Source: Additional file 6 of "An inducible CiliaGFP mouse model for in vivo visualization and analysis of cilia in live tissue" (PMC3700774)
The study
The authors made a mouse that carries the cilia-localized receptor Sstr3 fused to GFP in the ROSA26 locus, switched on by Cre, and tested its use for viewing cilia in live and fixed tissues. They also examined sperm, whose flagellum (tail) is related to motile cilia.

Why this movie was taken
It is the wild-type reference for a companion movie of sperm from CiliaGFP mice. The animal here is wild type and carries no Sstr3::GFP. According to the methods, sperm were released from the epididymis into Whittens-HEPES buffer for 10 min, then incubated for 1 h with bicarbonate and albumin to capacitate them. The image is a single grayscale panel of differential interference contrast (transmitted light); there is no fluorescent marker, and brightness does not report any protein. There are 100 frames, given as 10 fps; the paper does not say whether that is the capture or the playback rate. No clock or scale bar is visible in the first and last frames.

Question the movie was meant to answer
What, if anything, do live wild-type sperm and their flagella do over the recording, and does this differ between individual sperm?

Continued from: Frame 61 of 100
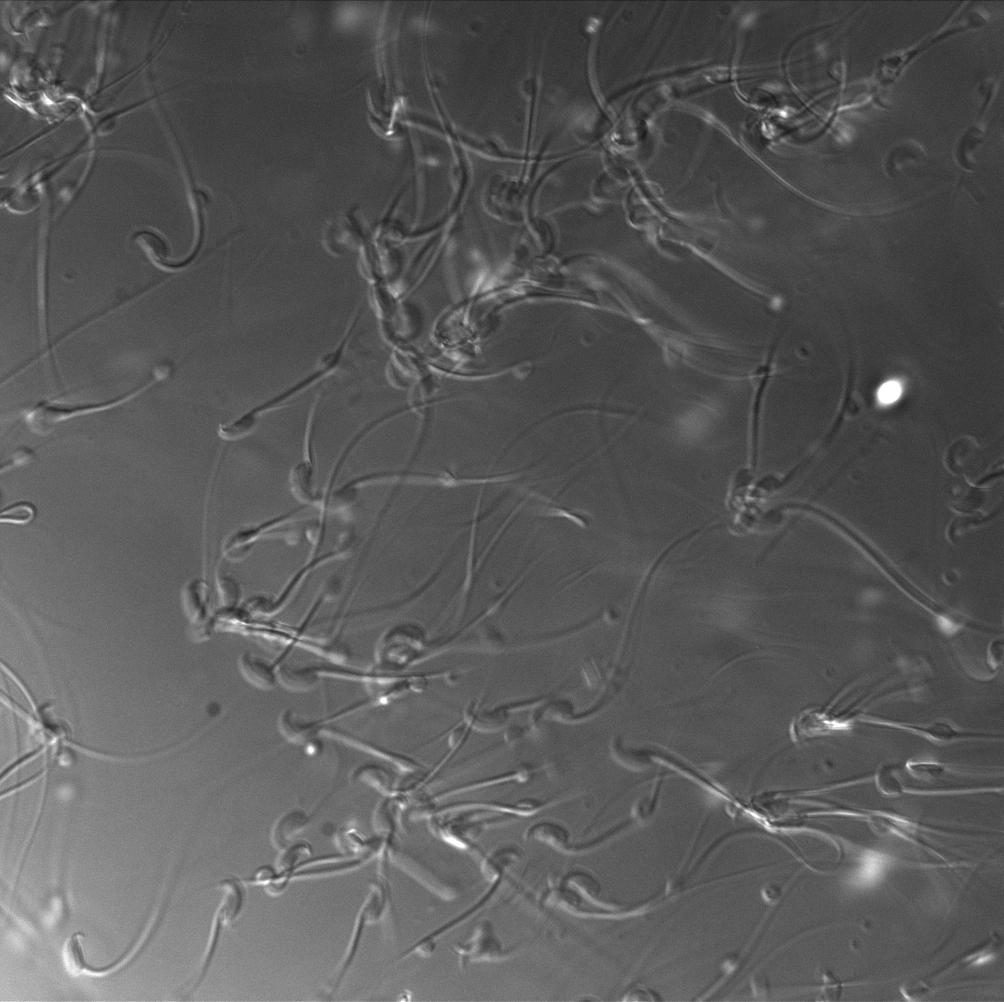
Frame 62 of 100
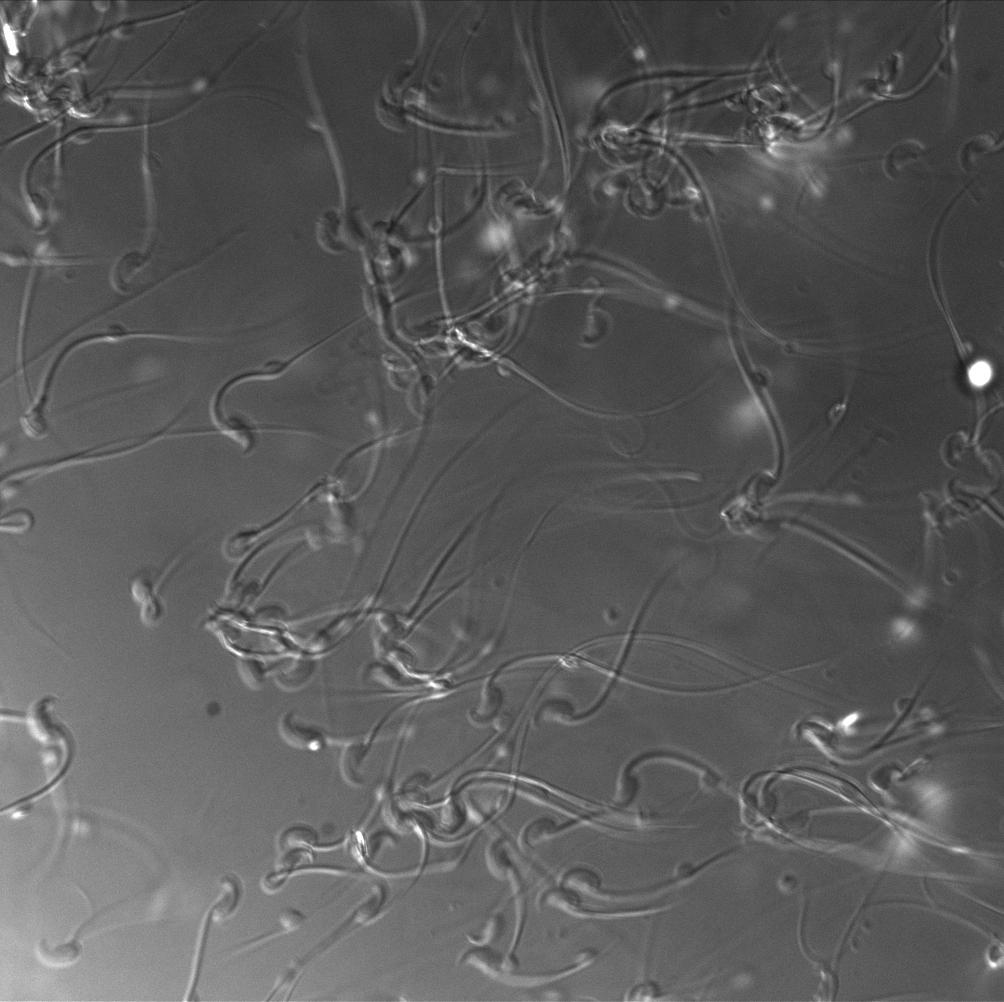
Several held sperm are again making the opposite bend from the previous frame, so dynein switching continues at close to half a cycle, or an odd number of half-cycles, per frame. The sperm above the hairpin arches its midpiece again; the one beside the lower group does too, as its head pivots back, repeating its frame-60 posture. The sperm below the uppermost cluster does the reverse and straightens. The tethered sperm below the merged group breaks the pattern: deeply arched in 60, it was straight in 61 and is still nearly straight now, so its sampled rhythm slips. These cells share similar rhythms but not one posture.

In the group that the bright particle is leaving, the upright straight midpiece is probably the one now curving into an S, and its arced neighbour seems to have swung down and blurred. The third tail keeps its direction, so bending still differs within a cluster. A sperm near the field's centre also barely changes, as before.

The hairpin moves slightly without opening. The particle makes another long step, compatible with stirring or flow.

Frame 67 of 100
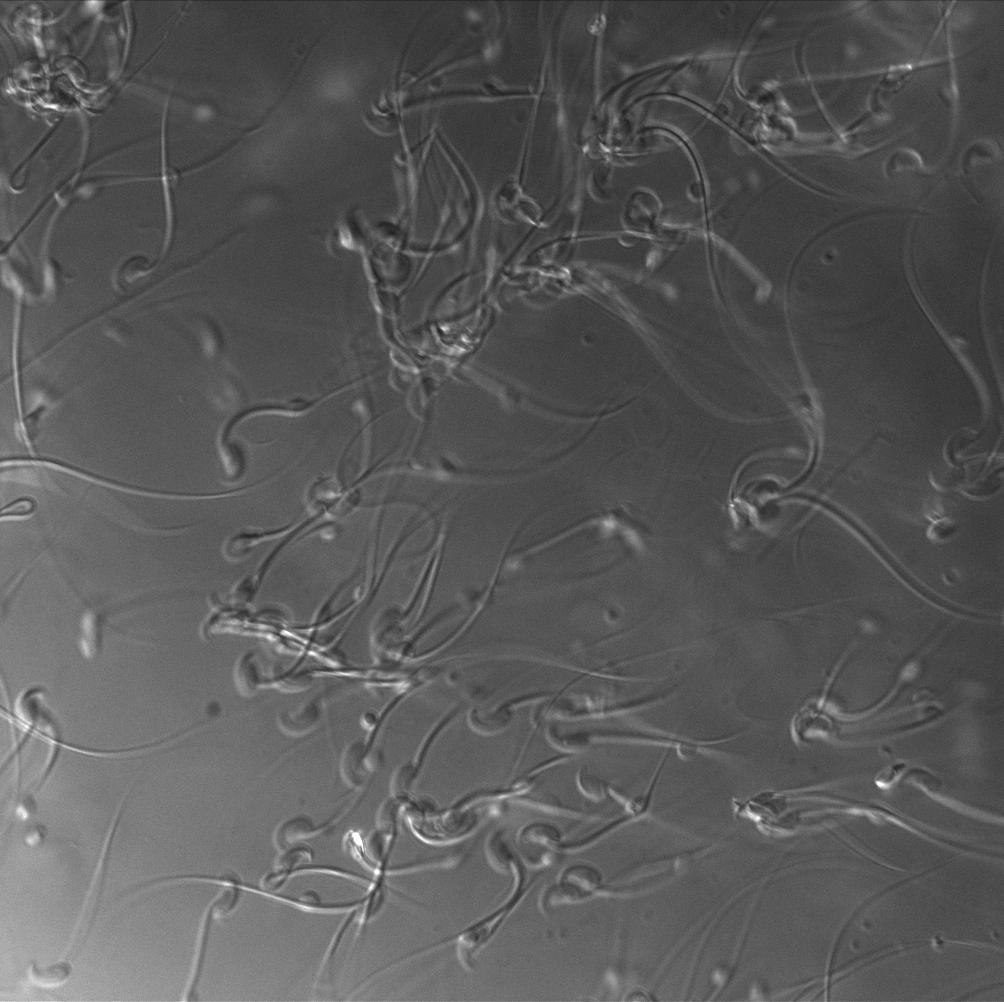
The held sperm beat on through this interval, and comparing neighbours now separates steady rhythms from slipping ones. The tethered sperm arches its midpiece in frames 63 and 65 and is nearly straight in 62, 64 and 66. The sperm above the hairpin hooks in 62 and 64, then stays straight for 65 and 66 before hooking again in 67. Because such slips keep recurring, in one cell and then another, dynein switching probably differs modestly in frequency from the sampling, or is uneven.

Near the field's edge, several tails of one group bow into a shared loop in 62, 64 and 66 and draw together in 63, 65 and 67. Adhesion or fluid coupling may align these flagella, unlike the mismatched tails seen earlier.

A sperm beyond the lower group swings its head from side to side on alternate frames with little net travel, probably recoiling against its own tail. The bright particle leaves, steps back and is gone by 65, fitting uneven stirring. The hairpin stays closed.

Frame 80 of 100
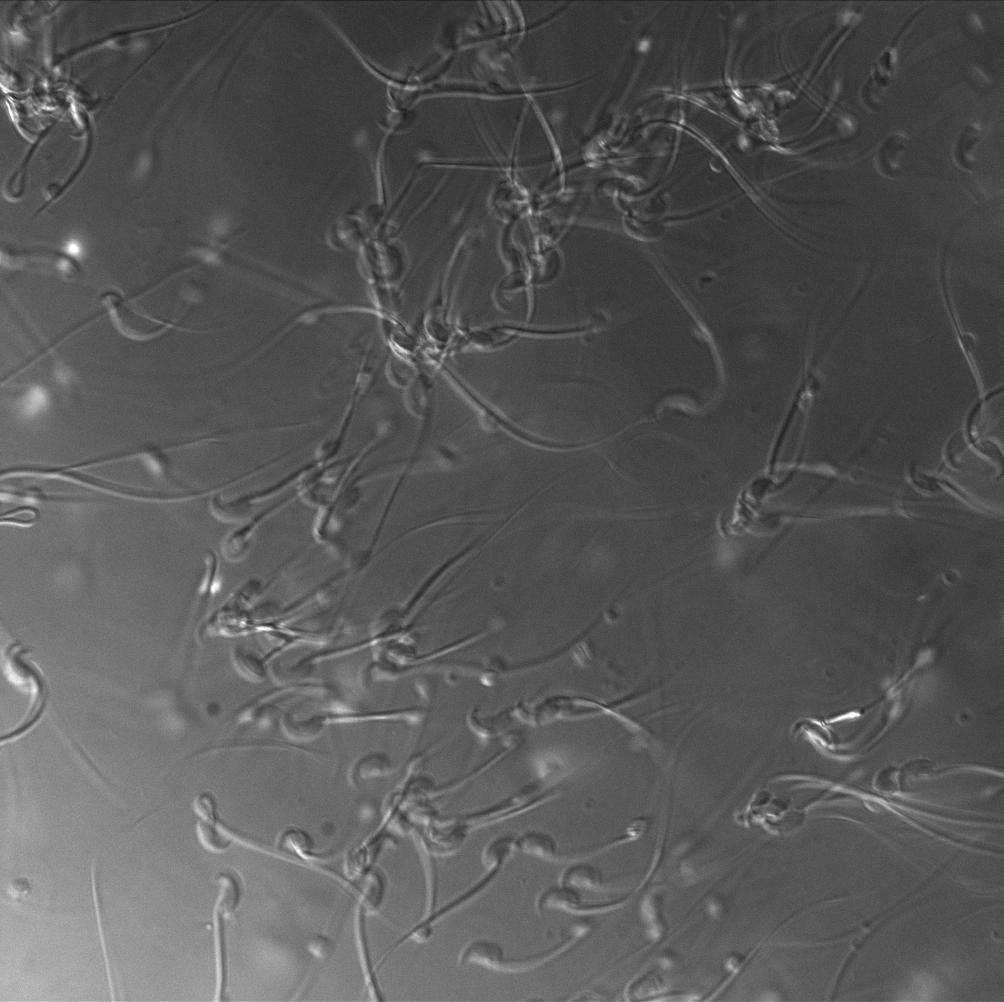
Held sperm are still beating, but neither their rhythms nor their attachments look permanent. The isolated pair's rising tail is bent in frames 67, 71 and 78 and straighter in 69, 73, 76 and 80. A lasting two-frame return would have matched 67, 69, 71 and 73, so the regularity I described for this pair was only temporary. Its dynein switching has probably changed rate or become uneven.

The sperm above the hairpin still arches and straightens its midpiece, but its head shifts by about a head length and now lies beside the neighbouring group. Its tether probably slips or stretches under flagellar thrust, though neighbours could also pull it. A free sperm, if it is the same cell throughout, crosses the space above it heads-first from 69 to 73, its midpiece going from straight to strongly arched.

Beside the lower group, a sperm whose midpiece turns back in a tight closed loop, with the head lying alongside the fold, also shifts by at least a head length from 73 to 79 while its free tail swings. A folded tail therefore need not be a dead one. The edge hairpin stays closed; most of that cell remains out of view.

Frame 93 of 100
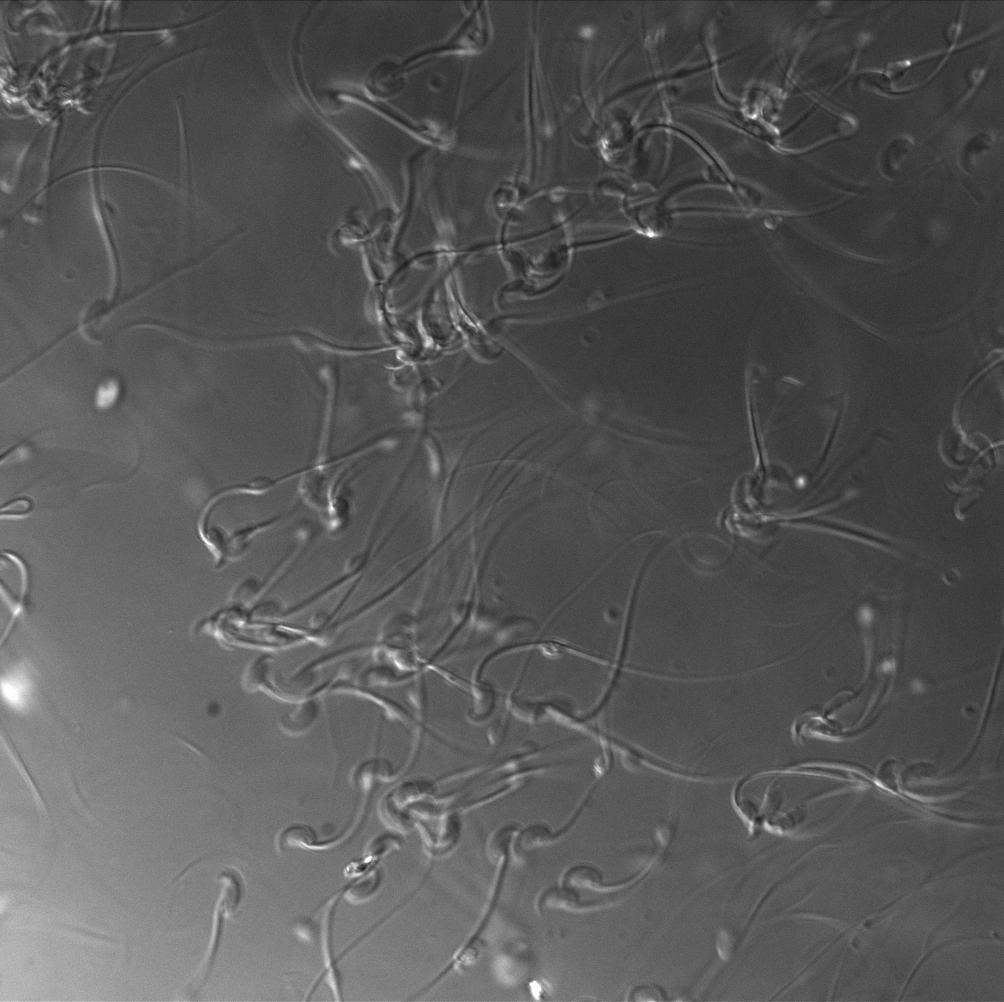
The folded sperm beside the lower group now swims out of the field, so a hairpin can still travel. It turns thin and edge-on in frame 82, then advances from 84 to 90 by about half a head length per frame, with the closed fold in front, the head tucked behind it and the tail trailing, and is gone by 91. Its head alternates between duller and bright views, so it probably rolls. A hairpin bend reverses the usual order, because the tail then pushes a cell whose head points backward. In other work, hairpin mouse sperm lacking ODF4 keep a motile principal piece and also progress backward (PMC9941515). Having stayed beside the group and then left, it probably broke loose.

Among held cells, the sperm above the edge hairpin arches its midpiece in 82 and 84, straightens it by 89 and hooks it deeply in 93. Its head stays near the neighbouring group, so its earlier shift has not become escape.

A long, straight tail, or a fragment of one, above them keeps almost the same line while another sperm beside it bends its midpiece widely. Like the fixed tail below the upper central heads, it is probably rigid or stuck to the glass. The edge hairpin remains closed, but after this swimmer its shape alone is weak evidence of immotility.

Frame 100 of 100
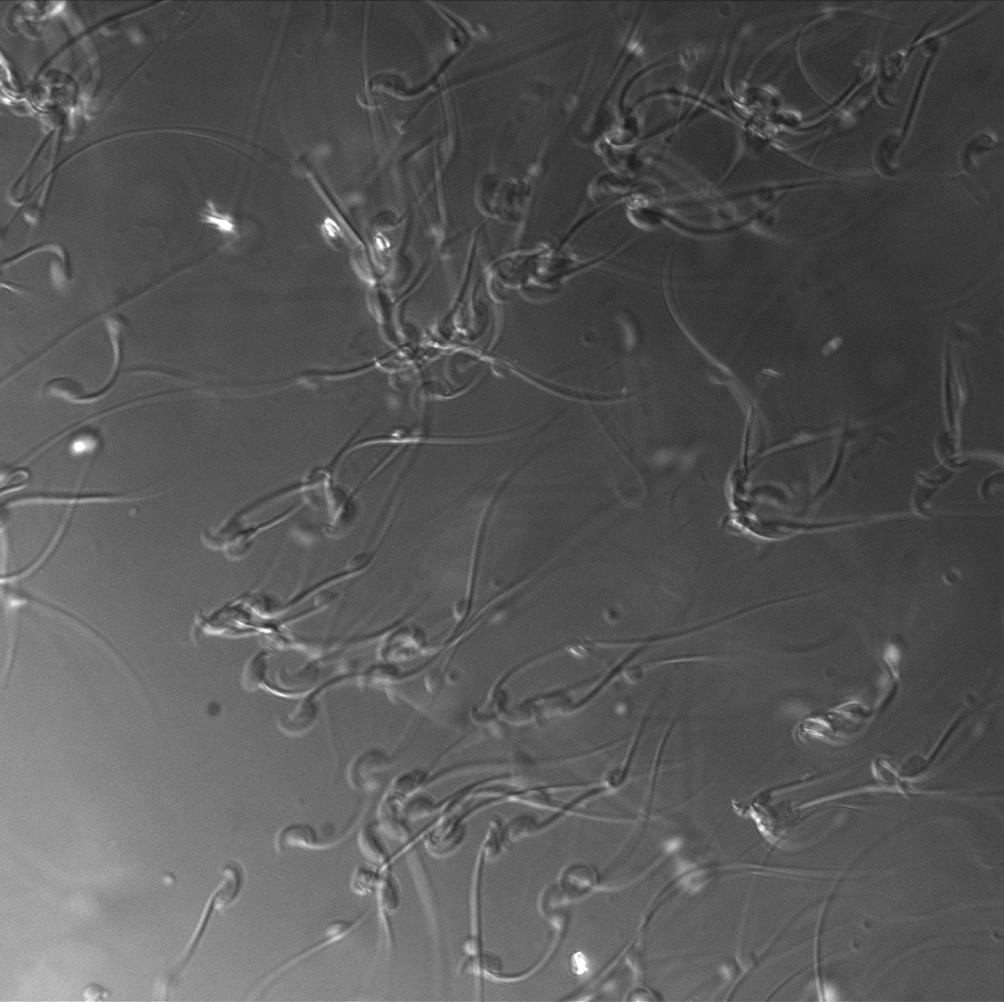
The sperm end as a mixed population, with active, held and rigid flagella still side by side. The sperm beside the long straight tail moves heads-first by about two head lengths between frames 94 and 97, then nearly stops while its midpiece keeps bending. It was probably only loosely held, or free and then caught. A bright particle drifts the same way before partly reversing, so flow may have helped, but a second particle climbs the opposite way, against one uniform current. The straight tail keeps its line throughout, as does the one below the upper central heads, strengthening the rigid-or-stuck reading.

A long tail of the isolated pair curves down in frame 96, straightens in 97, arches in 98, then curves down again in 99 and straightens in 100. This return of about three frames differs from the two-frame returns of other cells, so dynein timing varies or simply aliases. The hairpin shifts but stays closed.

Across the recording, active sperm show no obvious collective slowing. Held cells swing their tails, a few free cells travel and some tails never visibly bend. Beat frequency and hyperactivation remain unresolved.

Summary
Mouse sperm swim when axonemal dyneins, powered by ATP, slide microtubule doublets alternately on opposite sides of the tail. What that bending achieves here depends on whether the head is free. Many heads cluster from frame 1 and stay almost in place through frame 100, so these active tails swing, pivot their heads and probably stir the fluid. If 10 fps is the capture rate, the recording lasts about 10 s.

Free cells convert bending into travel. A cluster advances by frame 22 and probably passes over a held group by 27. Single sperm, or possibly pairs, travel in frames 45–48 and 54–59, some probably rolling. One sperm with its midpiece folded back leaves the lower group and swims out with the fold leading (82–90). Held cells reverse their midpiece bends within one frame (22–23, 60–62). One repeats a posture every second frame from 39 to 61; the tethered sperm shifts between returns of about three and two frames (39–62). A few tails never visibly bend: one long tail below the upper central heads and a straight tail, or fragment, keep their lines throughout. Active cells show no obvious collective slowing by frame 100.

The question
The movie answers it partly. It shows clearly that many wild-type sperm bend their flagella throughout, and that individuals differ. Held cells beat with little travel (22–23, 60–62, 96–100), free cells swim heads-first (14–22, 45–48), a folded cell swims fold-first (82–90), and two fixed tails show no bending from frame 1 to 100. Neighbours also differ in posture and sampled rhythm (51–54, 61).

Beat frequency, wave direction and hyperactivation remain unresolved, because bends reverse between frames and the capture rate is uncertain. The deep bends are compatible with hyperactivation but do not establish it. In the companion CiliaGFP movie most tails hold one posture and few move, a clear contrast, but one field of each cannot separate an effect of Sstr3::GFP from sample handling or cell density.

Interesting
1. Sampled rhythms hold, then slip, and differ between neighbours (38–54, 62–80). Dynein switching may vary with calcium or ATP, or the sampling may be aliasing steady beats. I am confident of the slips, but not of their cause. Imaging at 200 fps or more, with a calcium indicator, would separate these.

2. A folded tail is not necessarily a dead one. One folded sperm swims away fold-first (82–90), as hairpin sperm lacking ODF4 do in other work (PMC9941515). The edge hairpin stays closed but bobs, and most of that cell is out of view, so its activity is unknown. The fixed tails (1–100) could be dead, short of ATP, damaged or stuck to the glass. The fold-first swimming is well supported, the cause of the fold is not. High-speed imaging at several osmolarities, with a viability stain, would test swelling at a retained droplet against fixed damage.

3. Tails of one group bow and draw together on alternate frames (62–67), whereas another cluster's tails mismatch (61). Head adhesion or fluid coupling might synchronise some flagella. My confidence is low, since independent beats can alias alike. High-speed phase tracking, while varying viscosity or dispersing clusters, would test coupling.

